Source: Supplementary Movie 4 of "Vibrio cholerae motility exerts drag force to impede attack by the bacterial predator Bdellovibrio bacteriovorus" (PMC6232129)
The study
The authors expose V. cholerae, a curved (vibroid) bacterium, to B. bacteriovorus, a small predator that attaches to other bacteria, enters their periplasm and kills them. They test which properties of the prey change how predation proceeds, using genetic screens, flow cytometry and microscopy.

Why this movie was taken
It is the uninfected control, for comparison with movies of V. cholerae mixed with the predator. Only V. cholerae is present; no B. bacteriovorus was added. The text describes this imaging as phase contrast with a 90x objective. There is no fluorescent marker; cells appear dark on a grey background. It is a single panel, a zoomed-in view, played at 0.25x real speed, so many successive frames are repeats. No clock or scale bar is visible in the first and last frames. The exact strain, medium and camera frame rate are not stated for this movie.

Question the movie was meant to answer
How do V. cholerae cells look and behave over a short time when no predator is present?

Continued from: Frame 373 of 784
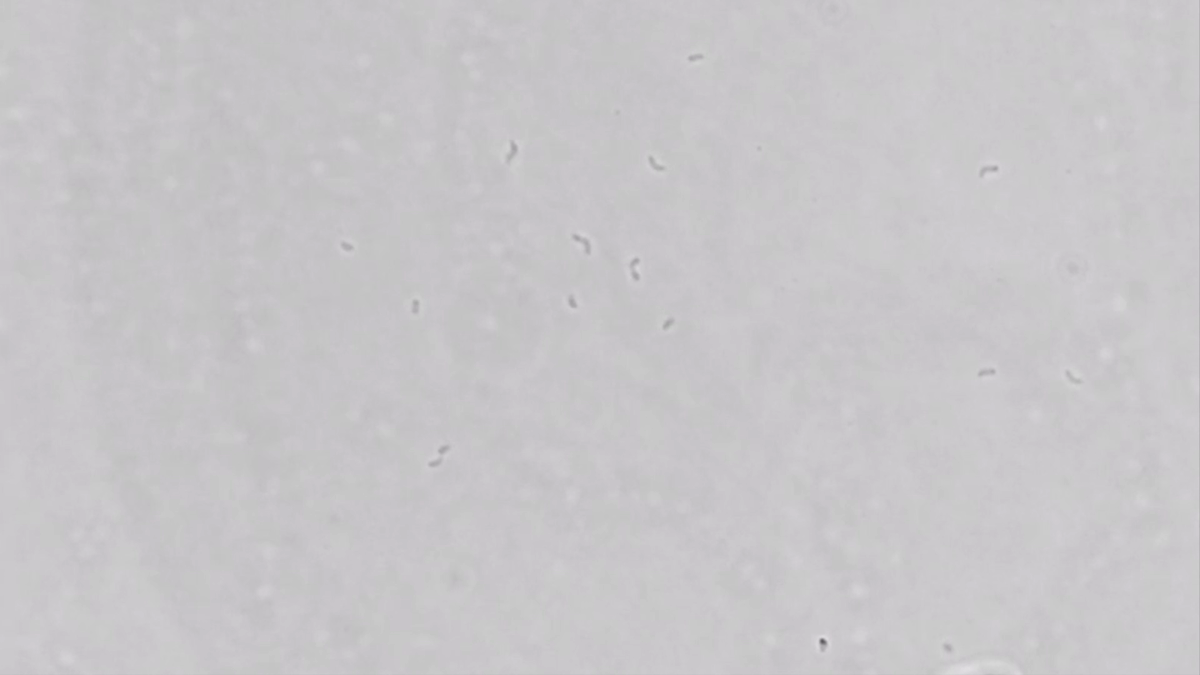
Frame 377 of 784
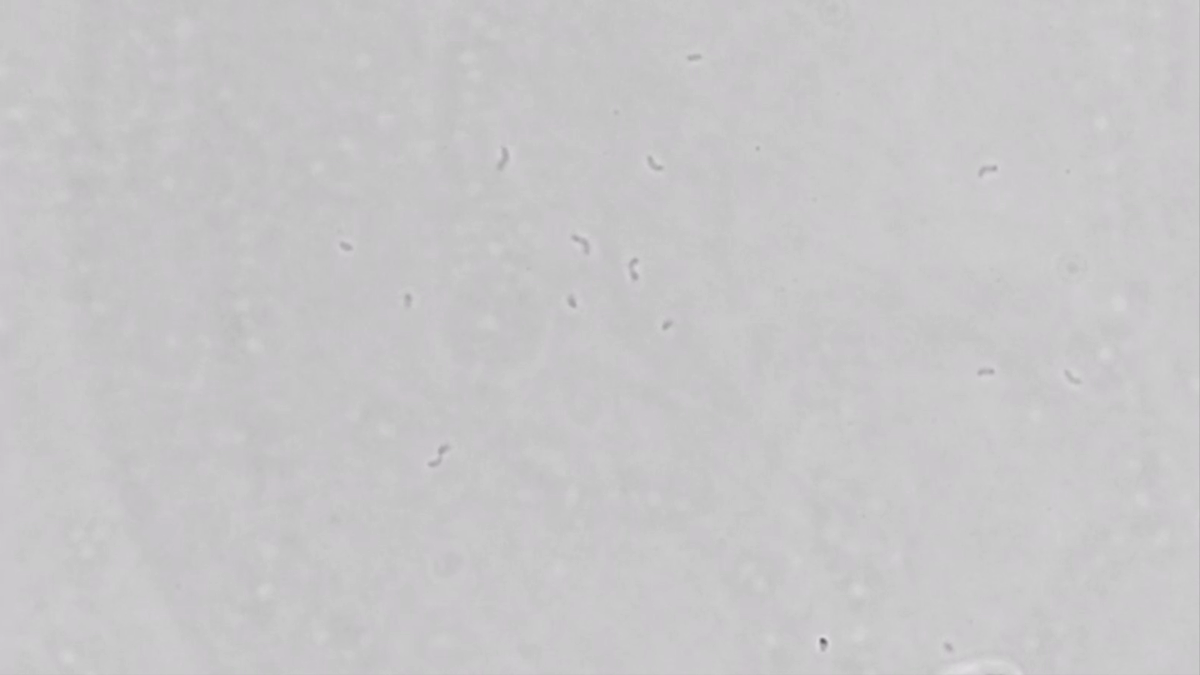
The two swimmers go on propelling themselves while their attached neighbours hold position, each adding another step shorter than its own body. The long curved swimmer now slides down and to the left, passing beside the central group instead of toward it, as I had put it before. That change of heading continues its clockwise arc, as wall drag would produce. Its bend stays on the right but smooths from a wavy outline into a simple arch, probably because a rigid body with some twist has rolled slightly further.

The short swimmer moves up and left, somewhat more leftward than before, so this step does not itself show clockwise turning; body wobble or Brownian reorientation could cause such a deviation.

The joined pair is unchanged: its narrow middle looks a little more continuous here, but it has brightened and faded by as much before, so this says nothing about division. The long tethered cell stays in its stalled pose, the short cell below the bent one barely turns, and no cell rounds up.

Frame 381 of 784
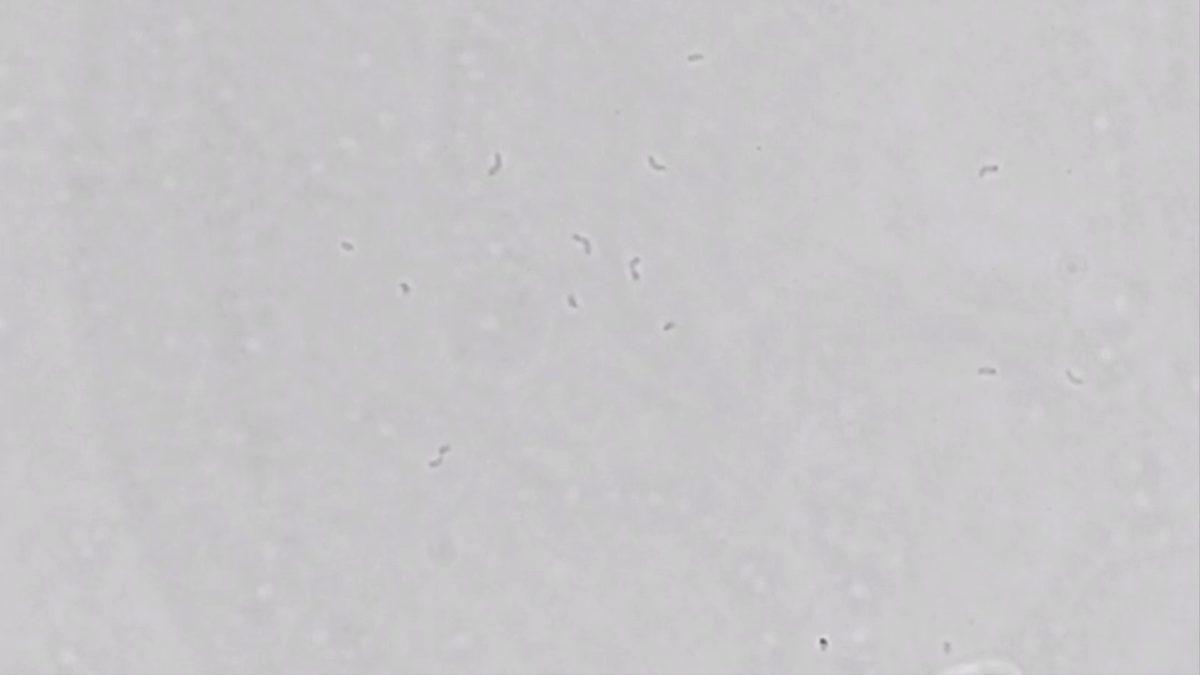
Only the two swimmers travel in this brief interval, each again by less than its own body length, while the attached cells stay put relative to one another. The short swimmer heads almost straight up, a clockwise change from its more leftward last step, so that deviation was probably wobble rather than an end to its wall-guided arc. Its body swings from nearly upright to a compact, oblique outline that no longer lines up with its path. A rod wobbling or tipping partly out of focus as its flagellum turns would look this way, and this does not indicate rounding.

The longer swimmer continues down and left. Its lower end swings left, turning the body clockwise with its curving track, and its smooth arch becomes a sharper bend, probably because the rigid body has rolled again.

The long tethered cell and the short cell below the bent one hardly turn, so both remain slow or briefly paused. The joined pair is still together.

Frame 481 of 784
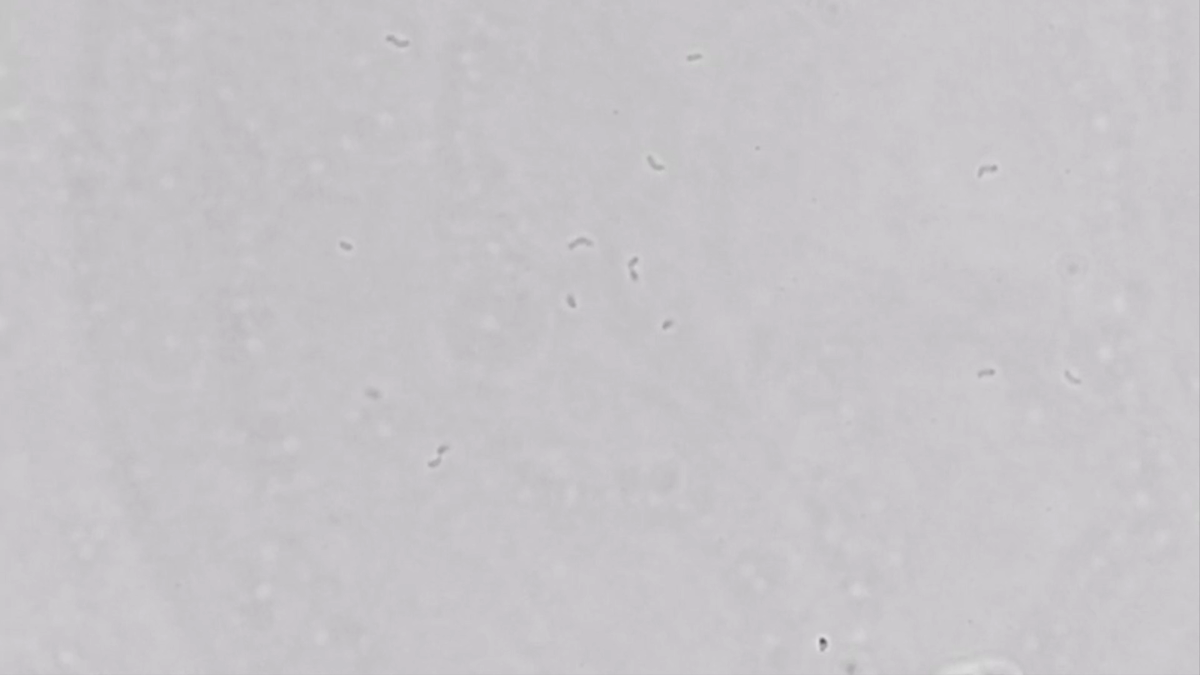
The flagellar motors of the tethered cells keep working, so the slowing I noted in the last few steps was temporary. The long tethered cell swings its outer bend clockwise through most of a full turn, with another slow stretch late on. The short cell below the bent one turns the same way while its body circles a nearly fixed point, completing about one revolution. Brownian wobble would hardly sustain that, so the cell is probably held near one pole and spun by its flagellum. The stationary cell off to the side only rocks slightly.

The short swimmer traces another clockwise loop, tight beside the group, then wider and faster as it blurs near the joined pair. It is probably rising from the glass, where drag on its body and wall steering weaken. The longer swimmer also arcs clockwise, sweeping left, up and back rightward, slowing at the end. The pair stays joined and no cell rounds up, so close encounters and turning are ordinary prey behaviour.

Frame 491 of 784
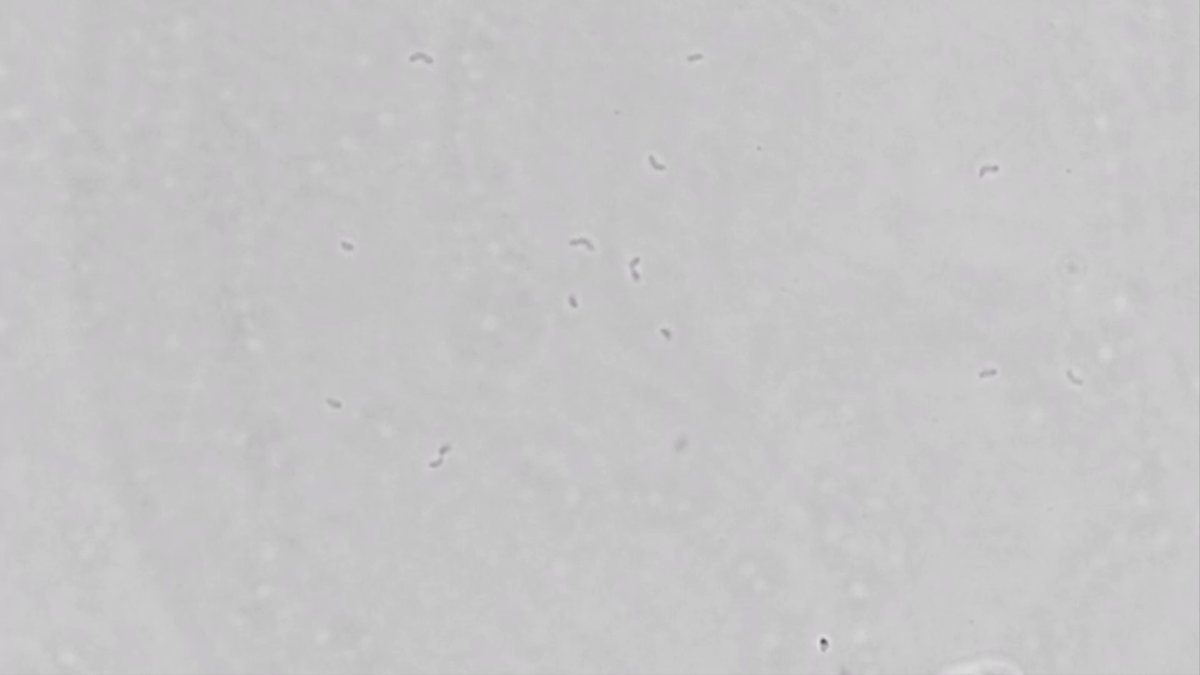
The short swimmer's departure from the glass was brief. It covers about two and a half body lengths leftward, away from the joined pair, and sharpens from a blur into a distinct rod. Its first step is fast and the next ones are shorter, as drag near the wall would produce, and its body tips almost upright and then back, fitting the same rolling or wobble. The longer swimmer advances steadily by about one body length. Its heading has veered clockwise from rightward to down and right, while its wavy outline becomes an arch as it probably rolls.

A faint body also appears below the central group late in the interval and edges upward. It is probably another cell swimming toward the focal plane, and its round look comes from defocus, so it gives no evidence of rounding.

The short cell below the bent one swings clockwise by roughly a quarter turn as its centre shifts, consistent with a spin about one pole. The long tethered cell tilts slightly the same way, and the joined pair is unchanged.

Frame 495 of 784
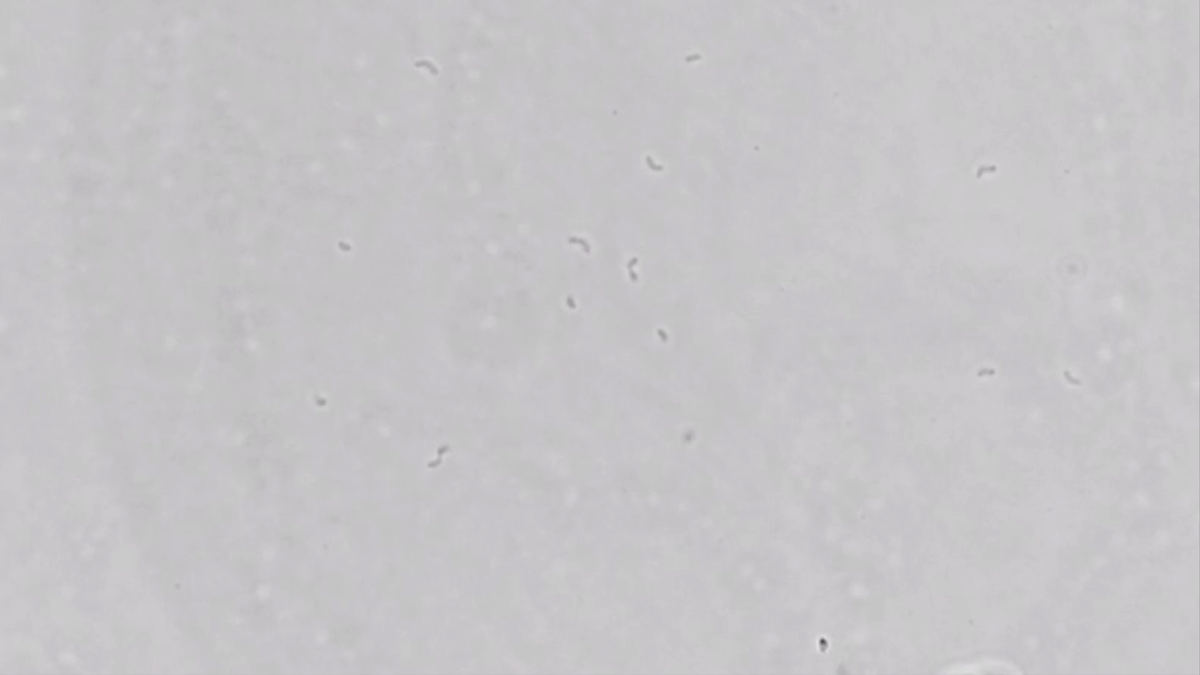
The newcomer below the central group is probably another free swimmer nearing the focal plane. Its blurred body contracts into a smaller, darker core as it moves up and right by nearly a body length relative to the attached cells. That supports my earlier reading that its roundness was defocus, although it has yet to show a rod or comma outline. Its step is about as long as the short swimmer's and points a different way, so bulk flow cannot account for both.

The short swimmer continues left and slightly up, and its rod shortens to a compact outline, probably as it tips or rolls again. The longer swimmer advances down and right by about half its length, its arch tilting clockwise along its track.

The long tethered cell and the short cell below the bent one both tilt clockwise, consistent with continuing flagellar torque. The joined pair and attached commas keep their shapes.

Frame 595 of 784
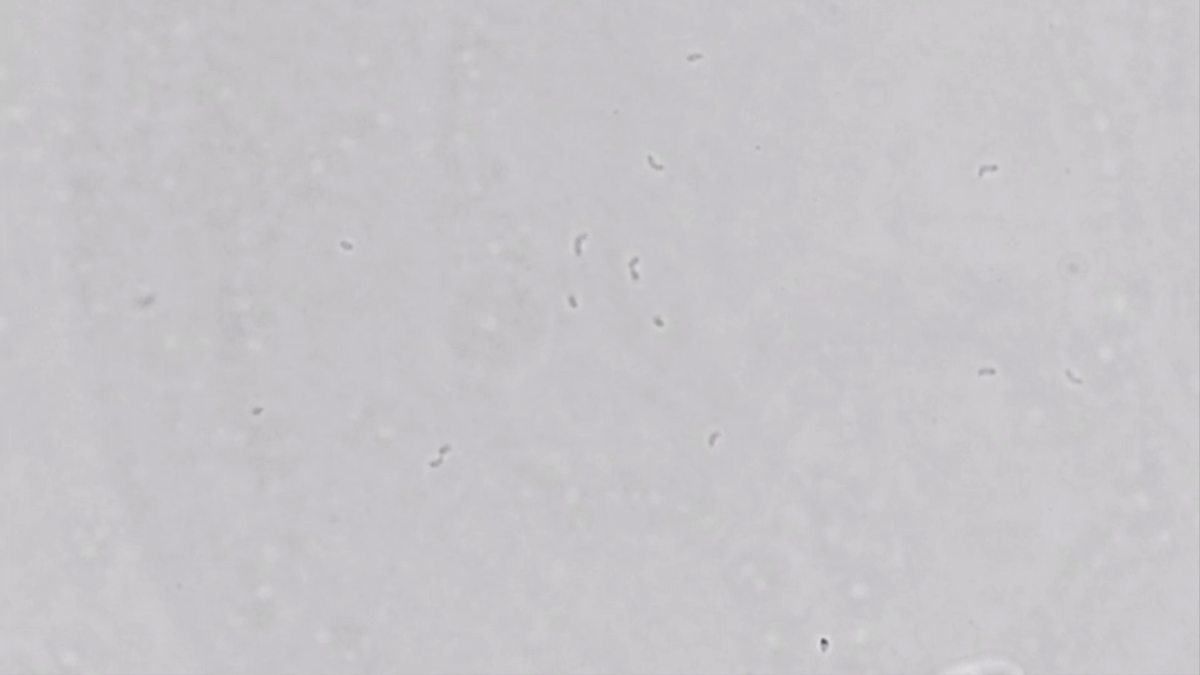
All three free cells now turn clockwise near the glass, so wall-guided steering is shared among them. The newcomer below the central group settles the earlier doubt about its identity: it sharpens into a comma and swims right, down, left and up, nearly closing a loop. Its roundness was therefore defocus. The short swimmer completes a similar loop and overshoots leftward.

The longer swimmer bends from downward to leftward, passes just below a short attached cell without dislodging it, then speeds up, straightens its path and blurs. It is probably rising from the glass, where drag is lower and the torque that curves its track weakens. Height may not be the whole cause: its earlier loops also ran faster on their leftward arcs while in focus, and the cell released near the debris slid the same way, so a slow leftward current may add to its speed.

The long tethered cell sweeps its outer bend clockwise through about two-thirds of a turn. The short cell below the bent one has sped up again, making nearly two and a half turns around its fixed point, more than twice its previous rate, as a motor regaining torque would drive. The joined pair has not separated and no cell rounds up.

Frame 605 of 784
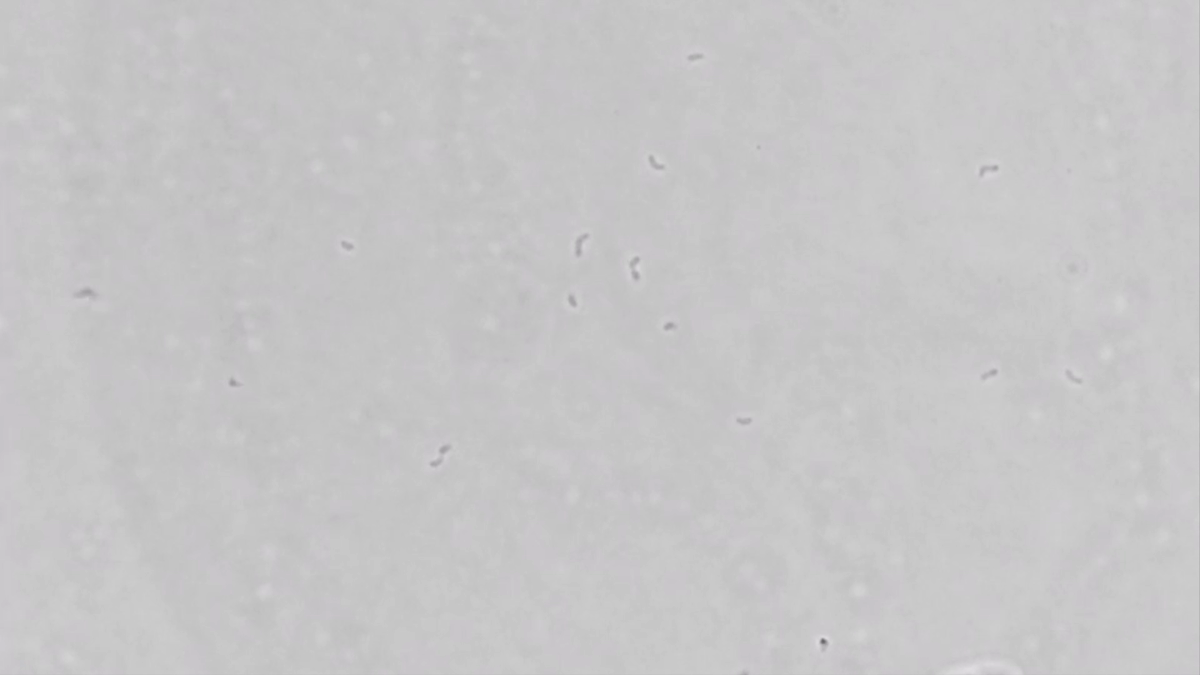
The swimmers show straight and curved runs side by side, probably set in part by distance from the glass. The longer swimmer covers a little over two body lengths leftward in even, almost straight steps while staying blurred, fitting my suggestion that it is above the surface, where the torque that curves its track is weak; a leftward current, stronger away from the wall, could help to carry it. Its bend flips up, down and up again, so its motor is evidently still driving the body's roll. The other two curve clockwise: the short swimmer veers from left toward upward, and the comma below the group turns from up and right to directly right over about two body lengths, its body swinging with its track as it begins another circuit.

The short cell below the bent one turns clockwise by about a third of a turn as its centre moves around its hold. The long tethered cell barely tilts, resting in a pose where it has stalled before. A stationary cell off to the side rocks counterclockwise, more like Brownian wobble than motor-driven spinning. The pair stays joined, and no cell rounds up.

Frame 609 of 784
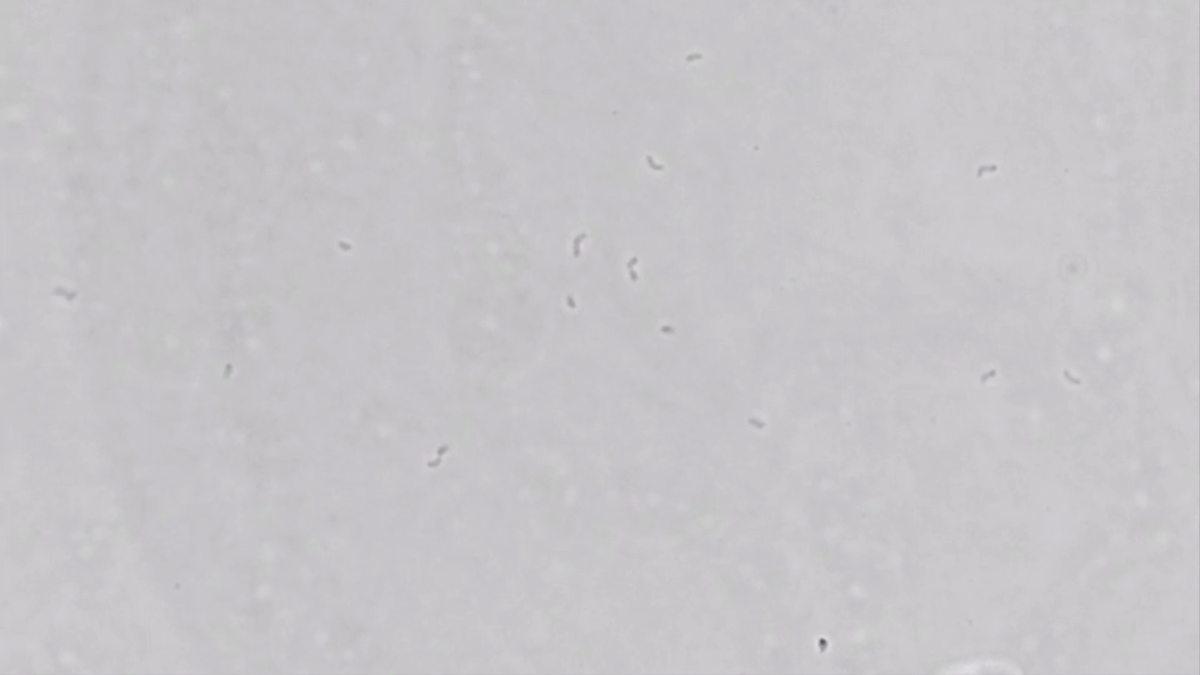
The three swimmers keep driving themselves in different directions during what amounts to a single short step, each covering less than about one body length relative to the attached cells. The short swimmer now heads almost straight up, and its compact wedge opens into a short upright rod lined up with that track, continuing the clockwise veer. The comma below the group moves right and very slightly down as its front end dips, so its arc is also still tightening clockwise under probable wall drag.

The longer swimmer continues straight left, still soft in outline, which fits my reading that it runs farther from the glass. Its arch becomes wavy, as a rigid, slightly twisted body would look while rolling against its flagellum.

The short cell below the bent one turns clockwise by a little under a tenth of a turn, so its motor is still working, while the long tethered cell stays in its stalled pose. The joined pair and attached commas are unchanged.

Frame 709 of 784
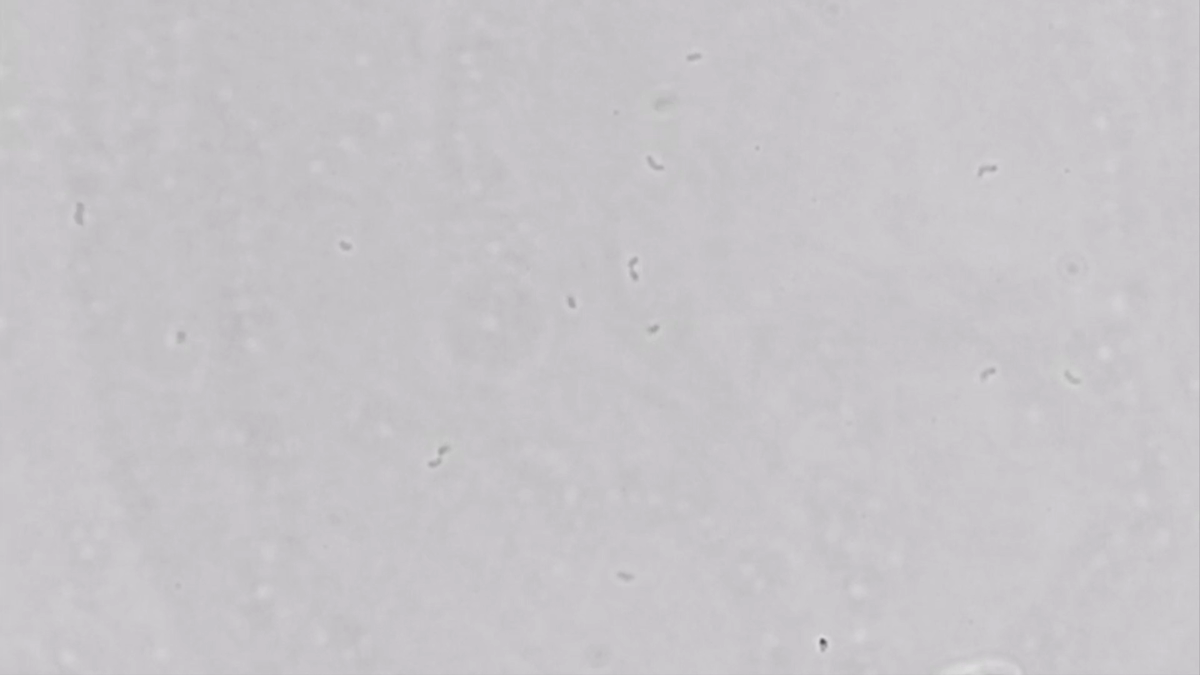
The long tethered cell breaks its hold and becomes a swimmer, so its attachment, too, was reversible. It first turns clockwise by roughly a third of a turn, from one of its two stall poses to the other. There it pauses and then lets go, heading upward and veering right past the attached comma before blurring near the top, about six of its own body lengths away. Such a quick, directed departure supports the earlier inference of a working flagellum driving its rotation. Release from a stalled pose suggests that torque was straining its link, perhaps MSHA pili, when it gave way, and the blur suggests it is rising from the glass.

The other swimmers also turn clockwise. The short one loops tightly past an attached cell; the comma below bends from rightward to downward to leftward. The longer one goes out of view on the left, and a similar cell, probably the same, returns sharper, slower and curving, as expected if it is back near the wall.

The short cell below the bent one circles its hold nearly two and a half times. The joined pair stays joined, and no cell rounds up.

